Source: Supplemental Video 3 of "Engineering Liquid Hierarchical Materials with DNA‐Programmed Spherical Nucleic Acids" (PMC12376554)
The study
The authors coat gold nanoparticles with nucleic acids to make spherical nucleic acids (SNAs). With four-branched DNA carrying self-complementary sticky ends, the SNAs assemble in salt solution into micrometre-scale droplets. The authors compare these with droplets made of DNA alone.

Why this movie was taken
It is one of a set of photobleaching experiments used to study how molecules move within droplets. There are no cells; the sample is a cell-free solution. The supplement lists Movie S3 as SNA droplets with 5 nm gold cores, assembled with thiol-tagged four-branched DNA; the file order does not confirm this, so the droplet type is not fully certain. Red is Cy3 fluorescence, labelling the droplets. Part of one droplet was bleached with a laser; the white box marks that droplet. Single-panel confocal movie. The printed clock runs from 0 to 13 min. Scale bar 10 µm.

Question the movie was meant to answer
What happens over time to the Cy3 signal in the bleached part of the boxed droplet, and how fast?

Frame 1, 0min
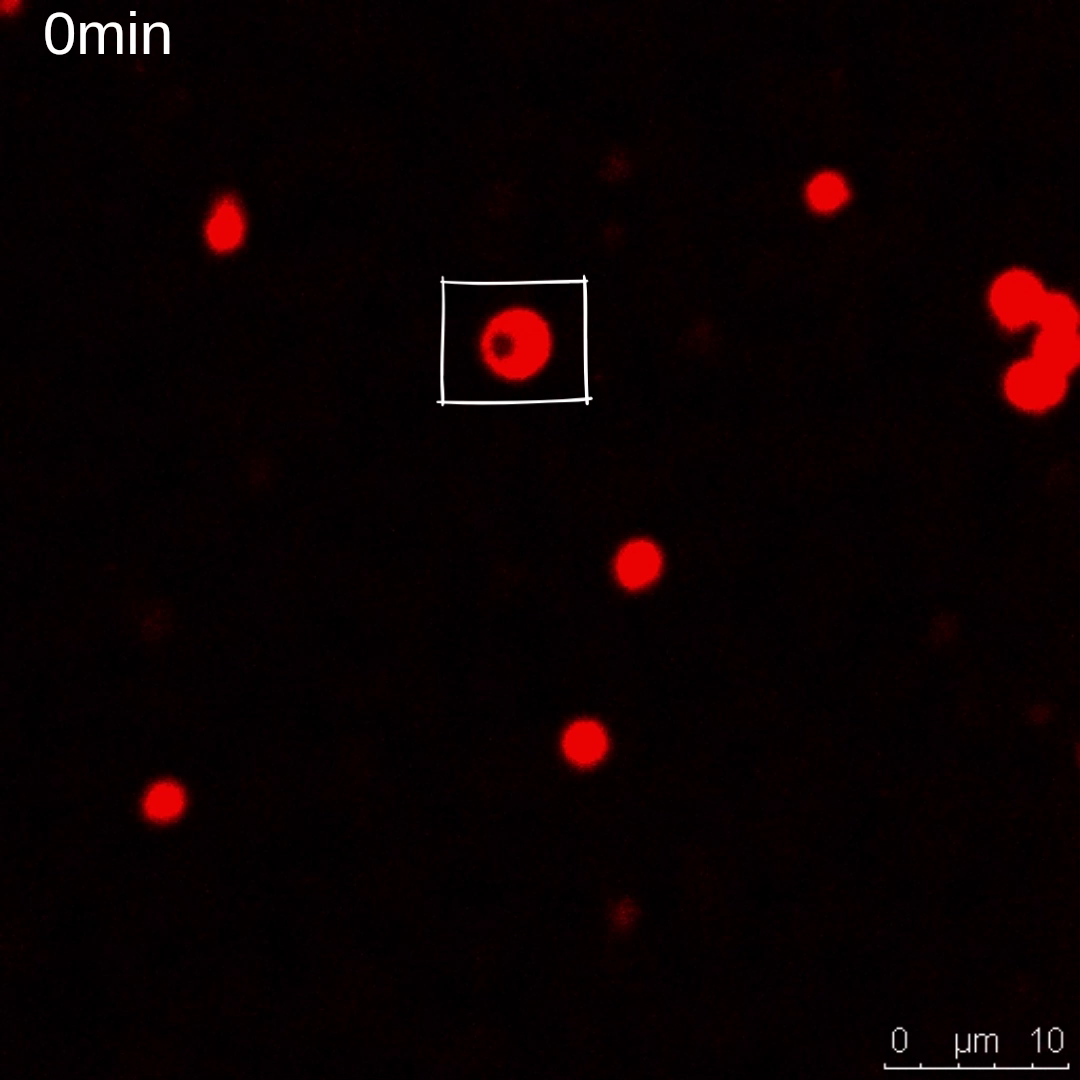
This is a cell-free condensate. Gold cores densely coated with DNA are crosslinked by four-branched DNA whose self-complementary sticky ends pair with one another, while salt screens the repulsion between phosphate backbones. Each sticky-end bond is weak enough to break and re-form, so the network can hold together as a dense phase while its members exchange partners. The same field appears in the companion bright-field recording listed for 5 nm cores, so these are very probably 5 nm SNA droplets, in which each core is a many-armed node that should move more slowly than a free DNA branch.

Cy3 is concentrated in compact, mostly round droplets about 2.3–3.9 µm across, with little signal in the surrounding solution, so phase separation has already happened. The rounding suggests that surface tension has shaped them. Several droplets near the edge of the field touch yet keep separate outlines, which could mean slow fusion or recent contact.

The laser has just destroyed Cy3 in an off-centre spot roughly 1.3 µm wide in the boxed droplet. Bright field shows a lighter patch at the same place, so the laser probably reduced light absorption there too, by removing Cy3's own absorption or by disturbing the gold–DNA network; the images do not say which. The spot is still sharply bounded, so little mixing has occurred. Refilling would require unbleached Cy3-DNA to move in, mainly from the rest of the droplet given the dim solution; a persistent hole would indicate an arrested, gel-like network.

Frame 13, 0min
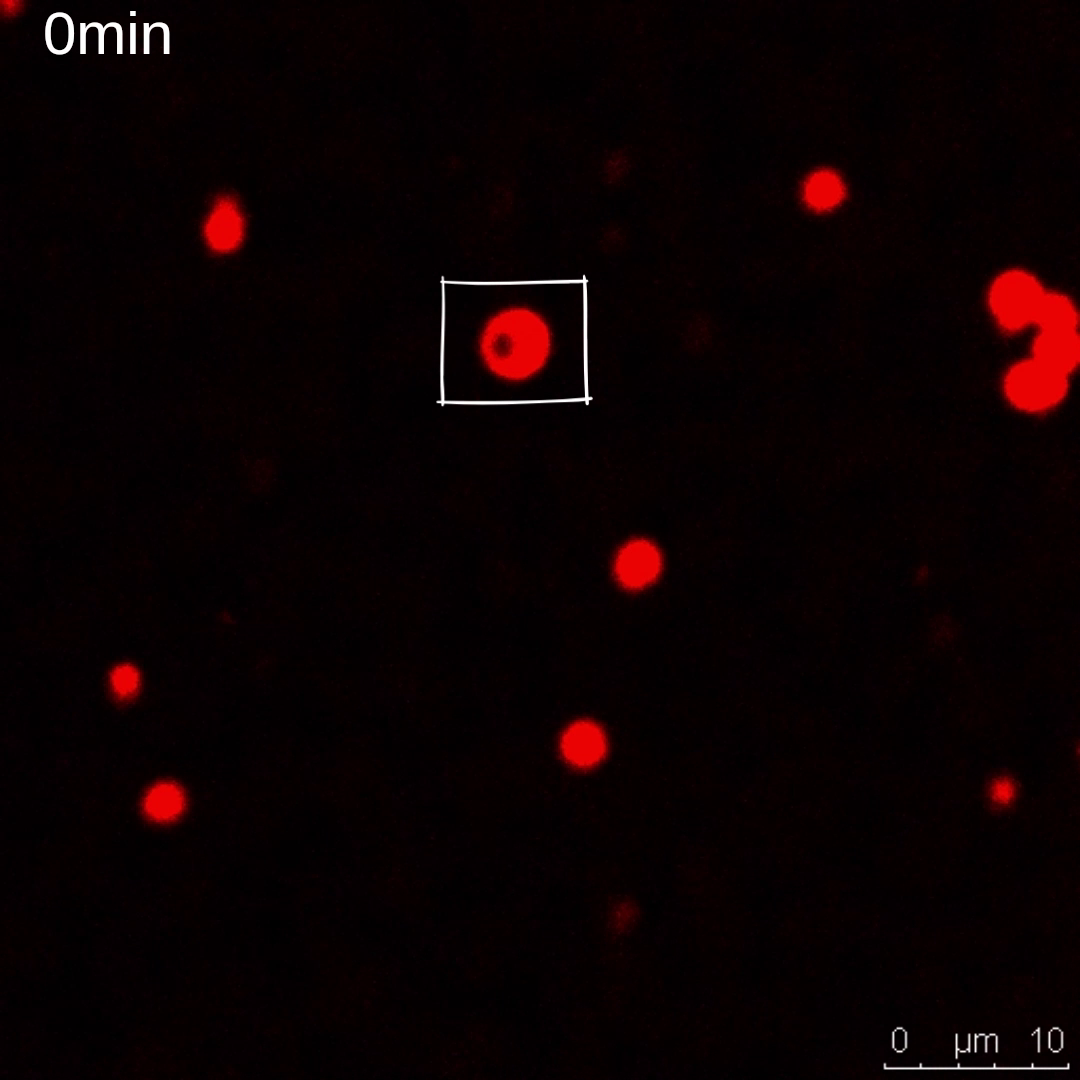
Labelled DNA is moving into the bleached spot of the boxed droplet. The displayed Cy3 signal at its centre has risen from about 36% to 47% of the surrounding level, and the hole has narrowed from about 1.2 to 1.0 µm at half depth, while the droplet keeps its size and sharp edge. Narrowing from the rim is what partner exchange should produce: Cy3-DNA in the surrounding dense phase trades sticky ends and steps inward. Crosslinks to many-armed SNA nodes would keep that exchange slow, and the spot is still clearly a hole. The clock still reads 0 min, so this took about a minute at most.

Two small droplets, about 1.7 and 1.3 µm wide, have appeared, one on each side of the field and each within about 5 µm of a faint smudge that has vanished. They most likely drifted or settled into the focal plane; with scans this far apart, rapid growth cannot be excluded from abruptness alone. The touching droplets keep their separate lobes, so no fusion is visible over this short interval.

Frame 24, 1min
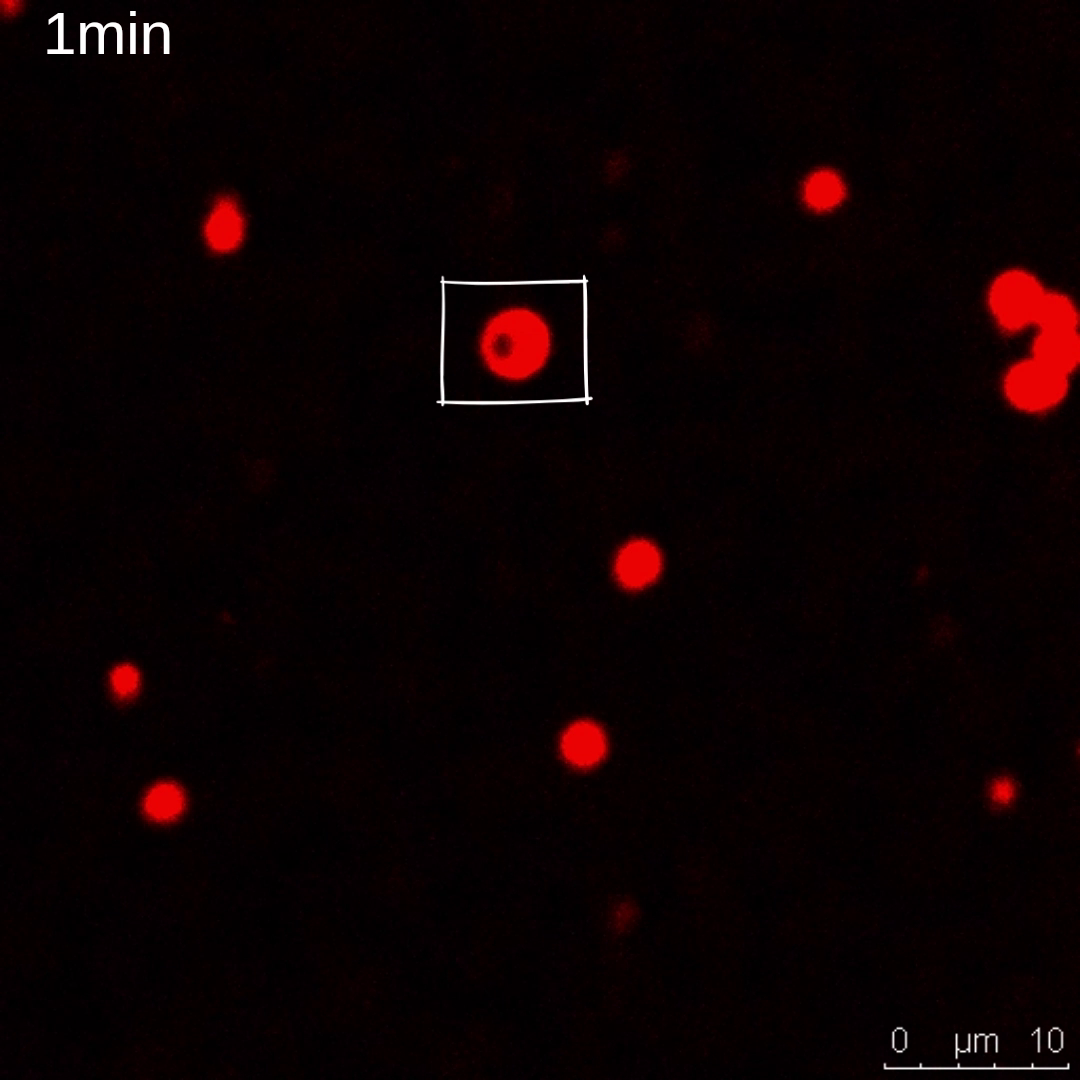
This interval adds no new observation of the boxed droplet: the clock has turned to 1 min over the same scan. The unchanged hole therefore says nothing about whether exchange has slowed, and the small inward gain already seen still stands.

That gain sets a rough limit. The hole is still distinct and has refilled by well under half after about a minute. Molecules diffusing freely through a spot about 1.2 µm wide would refill much of it in that time unless their diffusion coefficient were around 0.002 µm²/s or less, far slower than free DNA in solution. Labelled strands are probably held by several sticky-end bonds at once, so one bond opening rarely frees them, and multi-armed SNA nodes would strengthen this hold. A partly immobile network remains possible alongside the mobile strands.

For the same reason, the unchanged lobes and necks of the touching droplets add nothing about fusion.

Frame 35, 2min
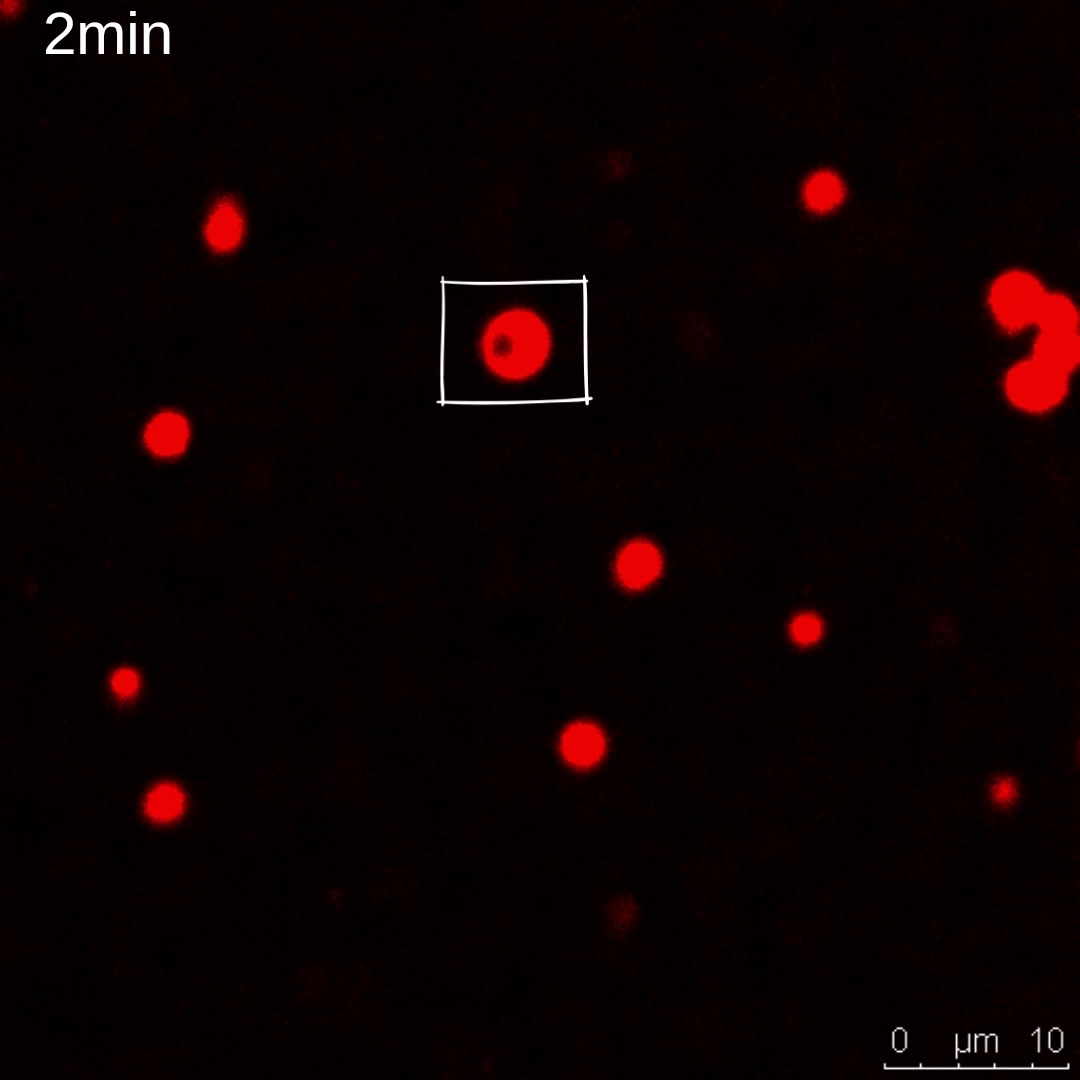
The DNA network in the boxed droplet is refilling the bleached spot slowly. At 2 min the hole remains distinct, but its centre has brightened again, from about 47% to 52% of the surrounding signal, and it has narrowed slightly. About a quarter of the displayed deficit has now gone. If less than half has refilled, a simple diffusion estimate puts the effective coefficient near or below 0.001 µm²/s, tightening the earlier limit. Slow bond-by-bond exchange explains the gain; a remaining immobile fraction is possible.

The hole also keeps its off-centre position. A freely suspended droplet of this size should turn by about a radian in a minute, so this one is probably stuck to the glass.

Two further droplets, about 1.8 and 2.6 µm wide, appear in one scan. Settling or drifting of dense DNA–gold droplets into focus explains such large newcomers better than new condensation, but with only one scan of them so far, it is not yet known whether they have attached. The touching droplets keep their necks, showing no visible fusion.

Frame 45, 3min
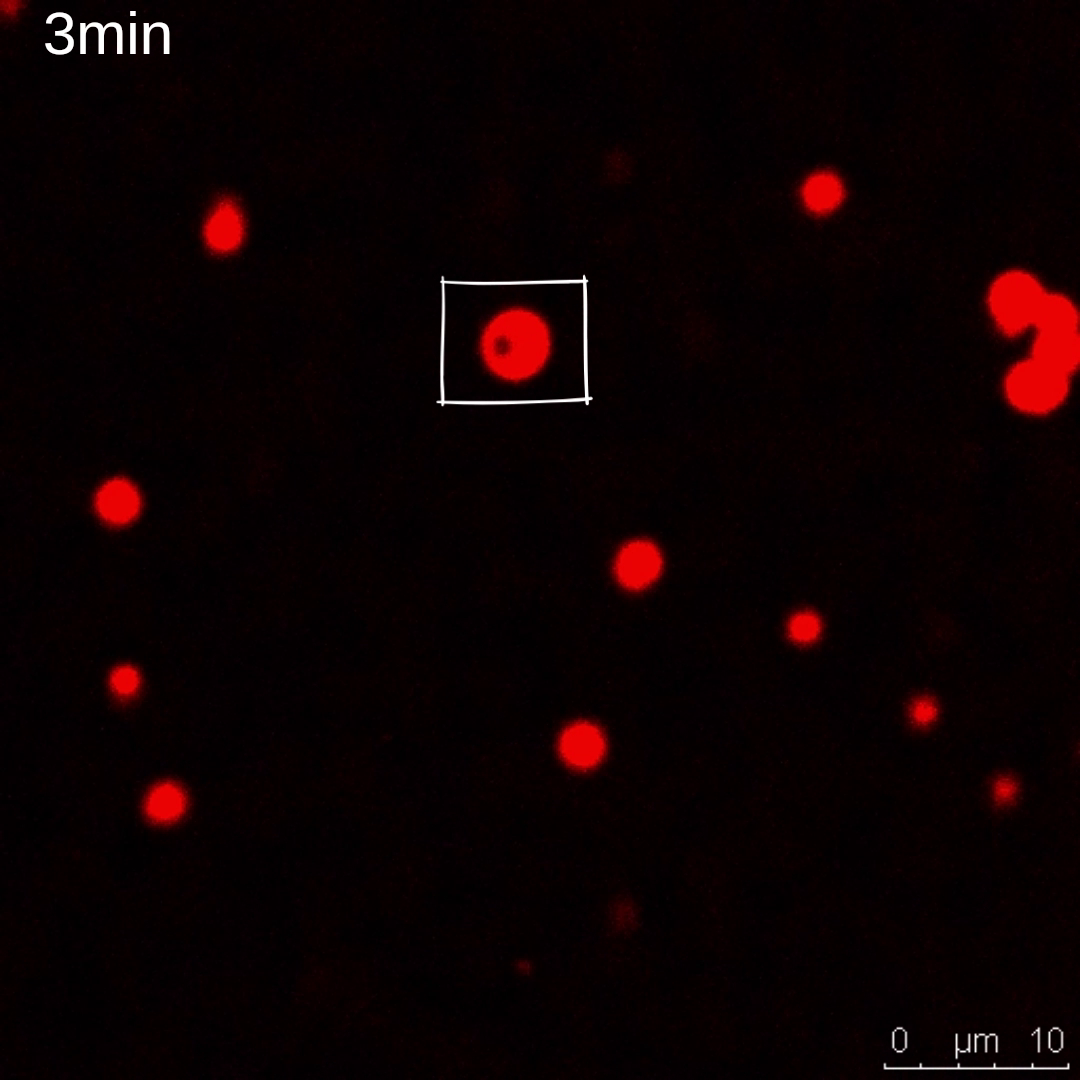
The crosslinked DNA in the boxed droplet is holding its position far more than it mixes, yet label continues to enter. The bleached spot remains an obvious hole at 3 min, but its centre has reached about 57% of the surrounding signal and it is about 0.9 µm wide at half depth, against 1.2 µm at the start. The droplet's edge is as sharp as before, so refocusing does not explain the gain. If less than half has refilled, simple diffusion would put the coefficient at about 0.0005 µm²/s or lower. The rest of the droplet looks evenly bright because the display is saturated, which would hide modest loss of label there.

One droplet has apparently moved about 4.5 µm, a distance Brownian motion allows a free droplet this size within a minute, while its neighbours stayed put, which argues against bulk flow. Replacement by a similar droplet is also possible. A droplet about 1.4 µm wide has newly appeared, probably by settling. The touching droplets remain unfused, although the lower margin of the upper one has begun to bulge slightly.

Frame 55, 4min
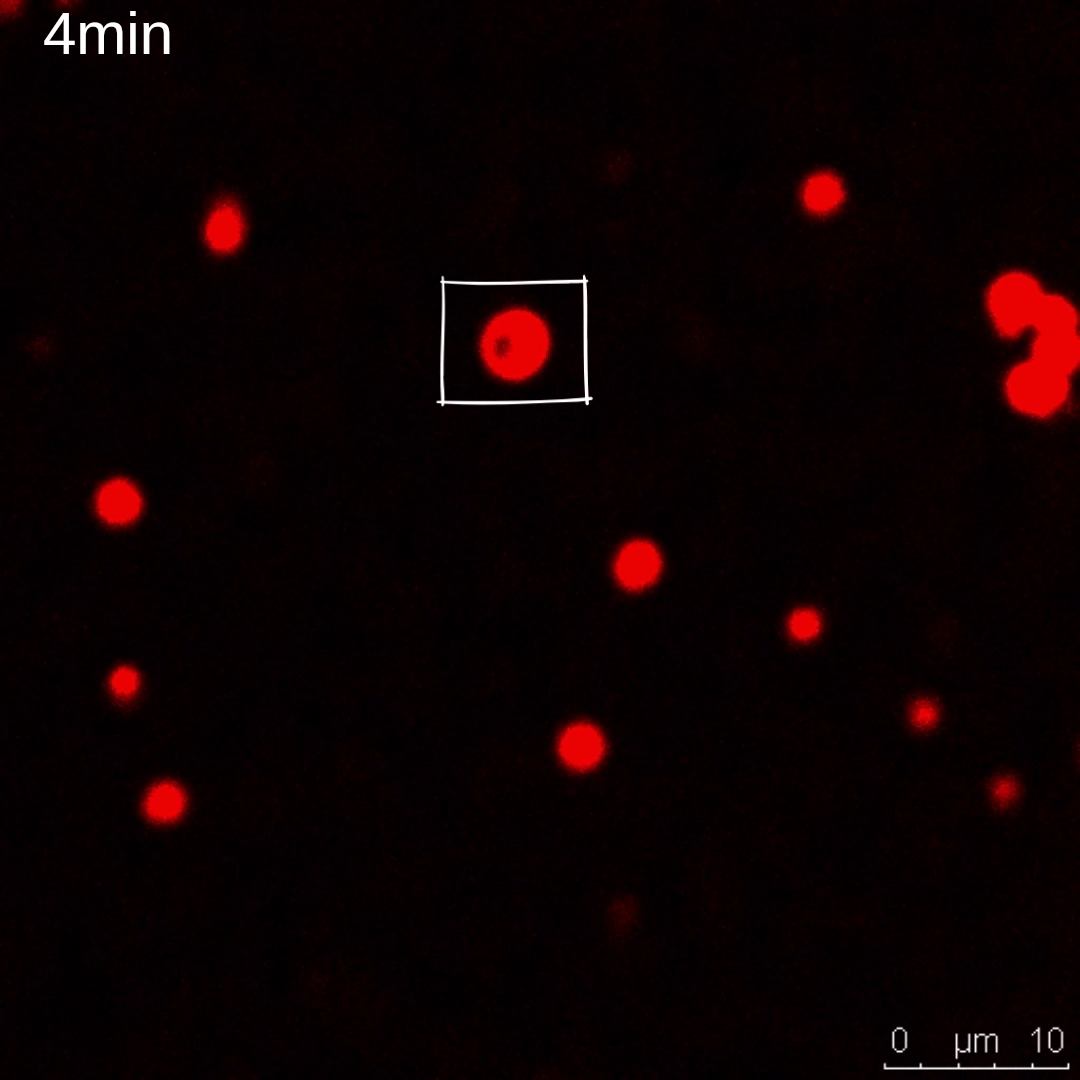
Cy3-DNA is still working its way into the bleached spot of the boxed droplet. The hole stays off-centre and distinct at 4 min, but its interior is patchier and its centre has brightened from about 57% to 64% of the surrounding signal. The droplet's edge stays as sharp as before, so simple refocusing is an unlikely cause, and partner exchange fits. Over a micrometre the network nevertheless mixes very little in minutes: if less than half has refilled, simple diffusion gives a coefficient of about 0.0003 µm²/s or lower, and a fraction that never exchanges remains possible.

The small droplets that arrived earlier have shifted by only about 0.1–0.2 µm. Free droplets this size would wander several micrometres in a minute, so they are probably held at the glass, which supports settling. In the touching group, the bulge beneath the upper droplet has become a small downward projection. A small droplet has probably lodged there without being absorbed, since the main lobes and necks are otherwise unchanged.

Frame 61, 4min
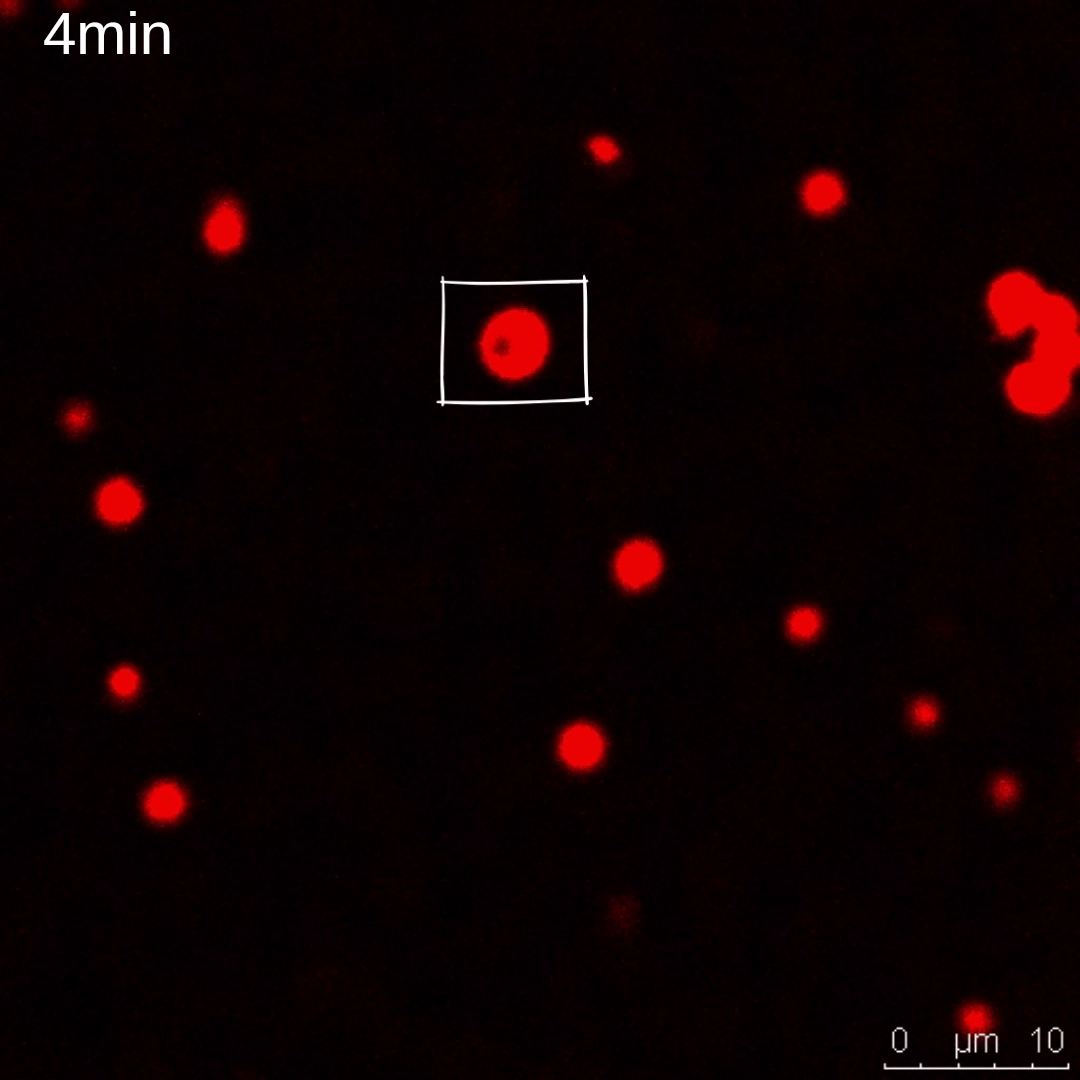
The DNA network in the boxed droplet shows only a small further gain of label. The bleached spot stays a distinct, off-centre hole of about the same size, with its centre now near 67% of the surrounding signal. About half of the displayed deficit has therefore gone since bleaching. The clock has not advanced, but other droplets have moved, so this is a later scan and the step is a real, if small, interval of slow exchange.

Outside it, free droplets are probably still arriving from solution. Three, each about 1.3–1.5 µm wide, appear in one step, and two lie about 1 and 4 µm from faint out-of-focus smudges that have vanished, distances Brownian motion easily covers. The elongated one may have moved during the scan or be a close pair.

Whole droplets therefore move far more readily than the DNA inside the boxed one. The touching droplets remain unfused, as expected if internal rearrangement is slow.

